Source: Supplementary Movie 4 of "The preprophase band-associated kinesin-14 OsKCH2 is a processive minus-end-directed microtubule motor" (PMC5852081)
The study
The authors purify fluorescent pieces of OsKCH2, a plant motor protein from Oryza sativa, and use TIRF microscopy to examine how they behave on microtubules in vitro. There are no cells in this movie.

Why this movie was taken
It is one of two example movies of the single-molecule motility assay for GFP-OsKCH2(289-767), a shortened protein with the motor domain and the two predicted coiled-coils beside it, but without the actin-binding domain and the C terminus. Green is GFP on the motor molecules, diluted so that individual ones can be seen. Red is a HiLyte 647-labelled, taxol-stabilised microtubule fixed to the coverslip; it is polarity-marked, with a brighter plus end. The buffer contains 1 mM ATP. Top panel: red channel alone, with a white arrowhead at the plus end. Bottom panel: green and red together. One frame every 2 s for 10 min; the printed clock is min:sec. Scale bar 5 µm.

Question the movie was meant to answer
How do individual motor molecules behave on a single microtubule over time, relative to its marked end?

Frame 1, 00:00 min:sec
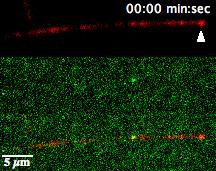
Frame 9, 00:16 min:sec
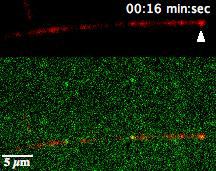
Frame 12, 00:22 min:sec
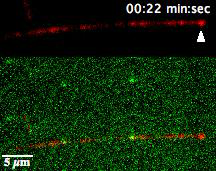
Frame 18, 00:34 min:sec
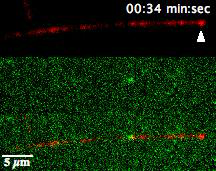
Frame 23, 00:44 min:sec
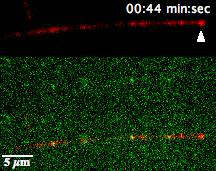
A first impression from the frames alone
One spot creeps toward the minus end at about a tenth of normal pace for the whole ten minutes. Frames: a slow spot can be followed from about 11.0 to 17.6 µm, near 0.01 µm/s, while other motors on the same lattice and in the same ATP walk near 0.1 µm/s. It shows no sustained reversal. Walkers cross lattice it occupied earlier without an obvious stop, so the slowness seems to travel with the molecule. Inference: a second slow processive state, a dimer with one impaired head, an autoinhibited or strongly bound state, or a small aggregate. A freely diffusing motor would be expected to reverse.

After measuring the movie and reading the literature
One bright motor spot creeps ten times slower
On one microtubule, one spot of the rice motor OsKCH2 creeps toward the minus end for ten minutes at about a tenth of normal speed; on average it is brighter than the ordinary walkers, which hints at a small group of motors, but how many motors it holds and why it is slow were not tested.

What was not tested comes first: how many motors the creeper holds, whether its one speed burst exceeds chance, and why it is slow. The creep itself is seen.

OsKCH2 is a rice kinesin-14 whose shortened dimer walks to the microtubule minus end. Twelve walkers on this microtubule move at 127±53 nm/s, as published (115±58). One spot of 13 tracks is different. It is present from the first frame to the last and goes from 11.15 to 17.61 µm from the plus end at 10.7 nm/s, with 1 of 29 twenty-second steps backward and an MSD exponent of 1.8. The off-lattice kymograph is empty and surface spots stay put.

The first reader's description needs correcting. The pace is not steady: most 20-frame blocks give 1-20 nm/s, with a burst near 54 nm/s at frames 205-215, as a walker arrives and does not emerge. That happened at 1 of 4 arrivals. The creeper is also 1.66 times as bright as the walkers on average, yet for frames 170-205 it is no brighter than the best walkers, and its brightness rises after 2 of 4 arrivals and falls after the other 2.

My best guess, at 50%, is a small group of motors with some drag or a damaged member. It fits the mean brightness, the long survival under light (inference: laser power may differ) and slow segments in the tetramer movie, 4 of 9 measured. Evidence against it is real: the tetramer averages 100 nm/s, the slowest walker here is dim, and bright tracks in Movies 3 and 5 run at normal speed. A single impaired dimer (25%) or drag (20%) stays open. Movie 3, the only other movie of this construct, has no creeper in 5 tracks, so it is not known to repeat.

The paper already shows this track: it is the boldest line of Fig. 2f, right, uncommented in the passages I read. Its histogram has a few events near 20 nm/s and one peak. A reviewer asked whether dimers couple in this assay; this spot may be a case, but it does not threaten the main claim, which rests on the ordinary walkers. I did not open Author Response Figure 1.

Slow single-spot motility (PMC7015671) and multi-motor kinesin-14 particles (PMC6037785) are known. What remains is a single event: a creeper that briefly sped up when a walker joined. Two-colour dimers, step-counting and removal of dead motors would test it.

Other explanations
1. One dimer with a damaged head, or a slow state intrinsic to the molecule, about 25%. FOR: slow from first to last frame; steady direction; brightness at 170-205 within walker range; a dim slow walker exists. AGAINST: mean brightness above all 12 walker means; long-lived fluorescence; burst after one arrival. Untested.
2. Motor or small aggregate with drag (coverslip contact, extra CC2 contact), about 20%. FOR: variable speed, 1-20 nm/s. AGAINST: 6.5 µm of travel with no long arrest. Not separable from the best guess by this movie.
3. Slow tail of one broad speed distribution as the whole cause, about 5%. FOR: Fig. 2g has about 7 events near 20 nm/s and no second peak. AGAINST: this track is unusually long-lived and, on average, bright.
4. Diffusion, drift, display artefact: not supported (MSD exponent 1.8, immobile surface spots, empty off-lattice control).
5. Slow lattice region: unlikely; walkers run normally on lattice the creeper later occupies.

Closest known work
Nearest: PMC5852081 (source, opened), which plots this very track without comment in the passages read.
PMC7015671 (opened): full-length Eg5 creeps at 7 nm/s in 25 mM KCl against about 32 nm/s without the tail. Same: slow directed single-spot motility. Differs: kinesin-5, plus-end-directed, whole population, slowness assigned to the tail; bright clusters appear at 100 mM KCl.
PMC6037785 (opened): kinesin-14 HSET multi-motor processive particles, about 3-4x brighter. Differs: need soluble tubulin and the tail; move at 8.9 µm/min (about 148 nm/s), not slow.
PMC13265731 (opened): IFT52/70 oligomerises HSET and makes it processive; cites motor density slowing sliding. Differs: partner proteins, no creeper.
PMC7948976 (abstract only): KIF3CC dimer walks at 7.5 nm/s, so a dimer can creep; different family.
PMC4338441 (abstract only): Kar3 with a non-catalytic partner is processive.
Left as new: one OsKCH2 spot that speeds up briefly when a walker joins (1 of 4 arrivals); not found in print in 9 searches, visible but undiscussed in Fig. 2f.

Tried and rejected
Drift and diffusion, off-lattice signal, display saturation and uneven illumination do not explain the creep. A second speed peak was sought in Fig. 2g and is not there. Walkers passing without an obvious stop is only partly right: of 4 arrivals, 1 looks continuous (116-126), 1 could be crossing or hand-off (162-168), and 2 (about 37 and 209) do not visibly emerge. A simple rule that brighter spots are slower fails: dim slow walker in this movie, bright fast tracks in Movies 3 and 5. Not run: step-bleaching, and a chance test of the burst that allows for autocorrelation. The first Movie 9 kymograph followed a wrong line and was redone.

